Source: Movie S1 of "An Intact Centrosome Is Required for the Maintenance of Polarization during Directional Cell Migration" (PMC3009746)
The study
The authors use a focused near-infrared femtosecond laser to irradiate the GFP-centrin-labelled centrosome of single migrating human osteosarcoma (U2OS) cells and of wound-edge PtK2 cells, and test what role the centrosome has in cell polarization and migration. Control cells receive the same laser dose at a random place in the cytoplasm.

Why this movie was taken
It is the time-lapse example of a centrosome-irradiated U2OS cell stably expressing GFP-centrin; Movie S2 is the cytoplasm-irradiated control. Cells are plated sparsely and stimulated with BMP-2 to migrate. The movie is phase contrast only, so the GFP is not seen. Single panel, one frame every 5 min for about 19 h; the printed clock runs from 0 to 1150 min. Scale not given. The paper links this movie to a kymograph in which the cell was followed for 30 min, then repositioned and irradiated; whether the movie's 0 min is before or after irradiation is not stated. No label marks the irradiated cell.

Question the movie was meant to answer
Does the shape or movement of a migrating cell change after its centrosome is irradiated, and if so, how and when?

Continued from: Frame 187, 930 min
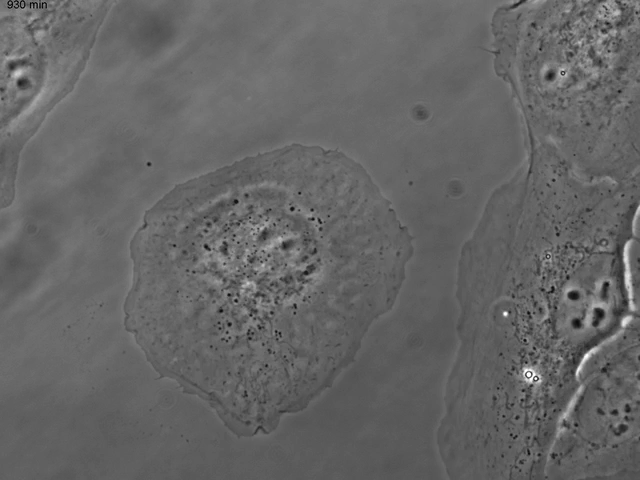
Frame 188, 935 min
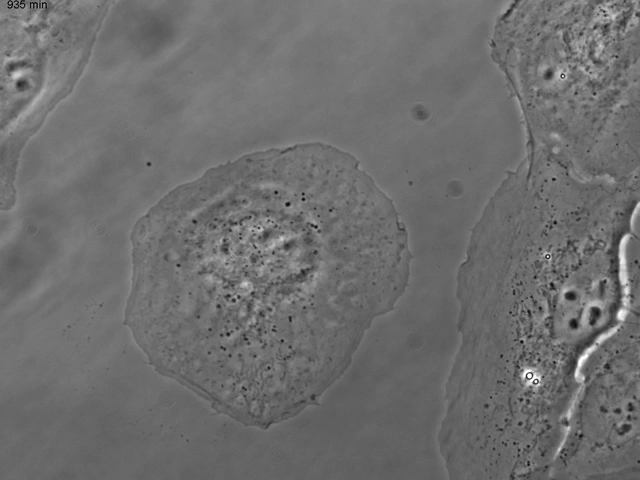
The isolated cell broadens its small protruding nub into a blunt corner instead of extending it, so this sector again fails to become a front. The notch in the nub disappears, and lamella fills the concave shoulder nearer the neighbours, leaving a short spike. The tip itself slips back by roughly 2% of the cell's width. Actin assembly probably spreads sideways along the margin as the folded membrane at the tip flattens or withdraws, with no contraction visibly coupled to it across the cell.

The side facing the neighbours keeps the ground it gained by 930 min and carries a small fold, so the two active sectors still coexist. The nucleus stays essentially in place, and thread-like organelles still reach toward the blunt corner without accompanying travel.

The adjacent neighbour holds its lamella edge with small new irregularities, while its nucleus and shared border barely move. Its sharper granules are partly a focus effect.

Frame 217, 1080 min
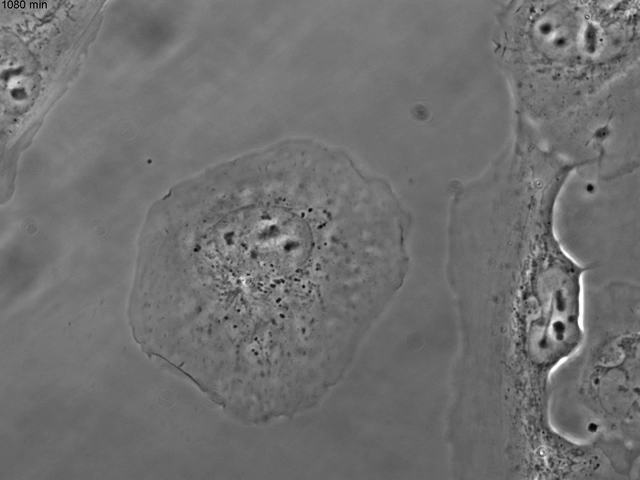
The isolated cell remains an unpolarized disc, while the adjacent neighbour shows what coupled movement looks like. That neighbour's rear edge has drawn in beside its nucleus by 950 min, facing what looks like bare substrate or very thin lamella; a second concave arc deepens from about 970 min beside a spread neighbour, and the two meet at a pointed attachment. Myosin II tension is probably pulling the rear in while adhesions pin the point. Its nucleus moves toward the lamella by about a tenth of the isolated cell's width, organelles crowd into a narrow band ahead of it, and the lamella's shoulder advances similarly, though the edge lower down slips back slightly.

The isolated cell ruffles on the side facing the neighbours at about 1010 min and again at 1055 min, then folds along the opposite flank at 1080 min. Its blunt corner rounds without advancing. The nucleus barely moves; its sharper outline is partly focus. The bright arc fades by about 1010 min as the centre flattens, and threads still fan from beside the nucleus. Actin and organelle transport continue, but no front couples to a retracting rear, consistent with centrosome damage yet not proof.

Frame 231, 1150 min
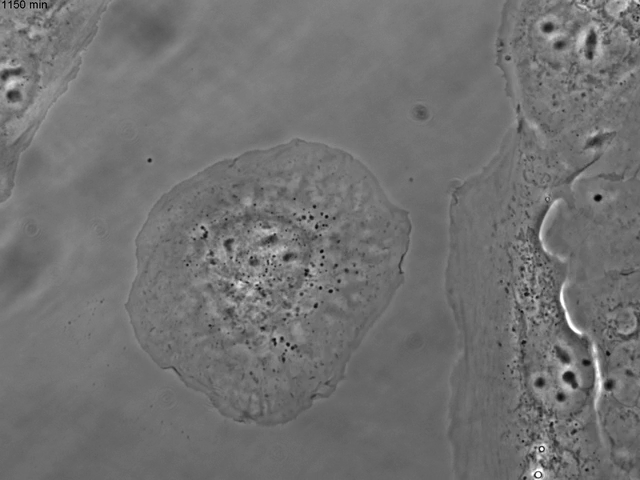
The isolated cell ends the movie as it has been for most of it: an unpolarized disc with a busy edge and no front. Its flank fold flattens by 1090 min, and the old blunt corner sharpens to a small point around 1115-1125 min, then rounds off again beside a transient notch, with no lasting gain. The nucleus stays put, although focus blurs its outline.

The adjacent neighbour reverses its rear retraction. The lower concave arc becomes a diagonal cleft by 1105 min, then a nearly straight border as the cell spreads backward. Its nucleus slides along the long axis by about a sixth of the isolated cell's width, while its front holds. Released adhesions or relaxed myosin tension could explain this. The coupled movement described at 1080 min was therefore temporary, making this neighbour a weaker contrast.

Lasting depolarization after the probable irradiation fits loss of centrosome-guided polarity, with actin protrusion spared; only the cytoplasm-irradiated control can exclude laser stress.

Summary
A crawling U2OS cell couples actin-driven protrusion at its front to myosin II contraction at its rear, and microtubules help keep the two ends different. Over the first 25 min, the isolated cell merged two lobes into one broad front, withdrew its tail and carried its nucleus forward. The field jumped and the illumination nearly doubled at 30 min, matching the repositioning step. Corrected for that jump, the cell's centre had moved by about a quarter of its width in 30 min. From about 35 min retraction eased, and by 50 min the rear foot had become a second lamella. The gaps between lamellae filled, leaving a flat, broad oval by 160 min that grew rounder by 230 min.

For the remaining 16 h, the cell ruffled at changing sites but established no lasting front. Allowing for stage drift, its centre moved by about 7% of its width between 160 and 1150 min. A blunt point formed by 780 min without starting travel. The nucleus turned by about 40°, mostly by 520 min, and then slowly turned back, while organelles repeatedly gathered and spread, so internal forces and transport probably continued. Neighbours ruffled, shifted their nuclei and reshaped, arguing against a general failure of the culture.

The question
The movie answers partly. Shape and movement both change: the polarized cell at 0-25 min develops a second lamella by 50 min, becomes an oval disc by 160 min and remains a disc at 520, 780 and 1150 min without sustained crawling. Loss of polarity begins within minutes of the probable irradiation and is complete in about two hours. Protrusion survives, while its lasting coupling to rear retraction does not. This fits a need for the centrosome in maintaining polarity. In Movie S2, the cytoplasm-irradiated control stays elongated (length-to-width ratio about 1.6-1.9) for 640 min, with a concave rear that fills and re-forms, so a general laser effect is a less likely cause of the rounding here. That control ends only about 7% of its width from its start, so the pair separates shape better than net travel. The laser hit, centrosome and target label are not visible, the polarized baseline is short, and each condition is one cell; spontaneous stalling is not excluded. Cells of other types that lack centrosomes can still polarize and move in 2D (PMC5898915), so the need may depend on cell type or on sudden loss.

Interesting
1. The former rear began protruding while the original lamella persisted (35-65 min). Microtubule changes may have released rear inhibition before affecting the front. The order is clear; the cause is uncertain. Rac and RhoA biosensors with traction-force imaging during ablation could test it.

2. Thread-like organelles radiated from a focus beside the nucleus at 520 min and streamed toward the new point at 780 min, while the nucleus turned one way and later back. The Golgi or a centrosome remnant may still organize microtubules, giving internal alignment and torque without travel; in other isolated cells actomyosin turns the nucleus (PMC12387757). The patterns are fairly clear despite focus changes; their source is a guess. Imaging EB3 and Golgi markers, with microtubule regrowth after nocodazole washout and myosin II inhibition, could separate these.

3. The isolated cell neither rounded up nor divided over 19 h, whereas a neighbouring cell was rounded and bright at 160 min and had spread flat by 200 min. Irradiation might delay the cell cycle, but 19 h may be shorter than a cycle, and the neighbour's mitosis is unconfirmed. Confidence is low. FUCCI reporters and longer imaging of irradiated and control cells could test it.

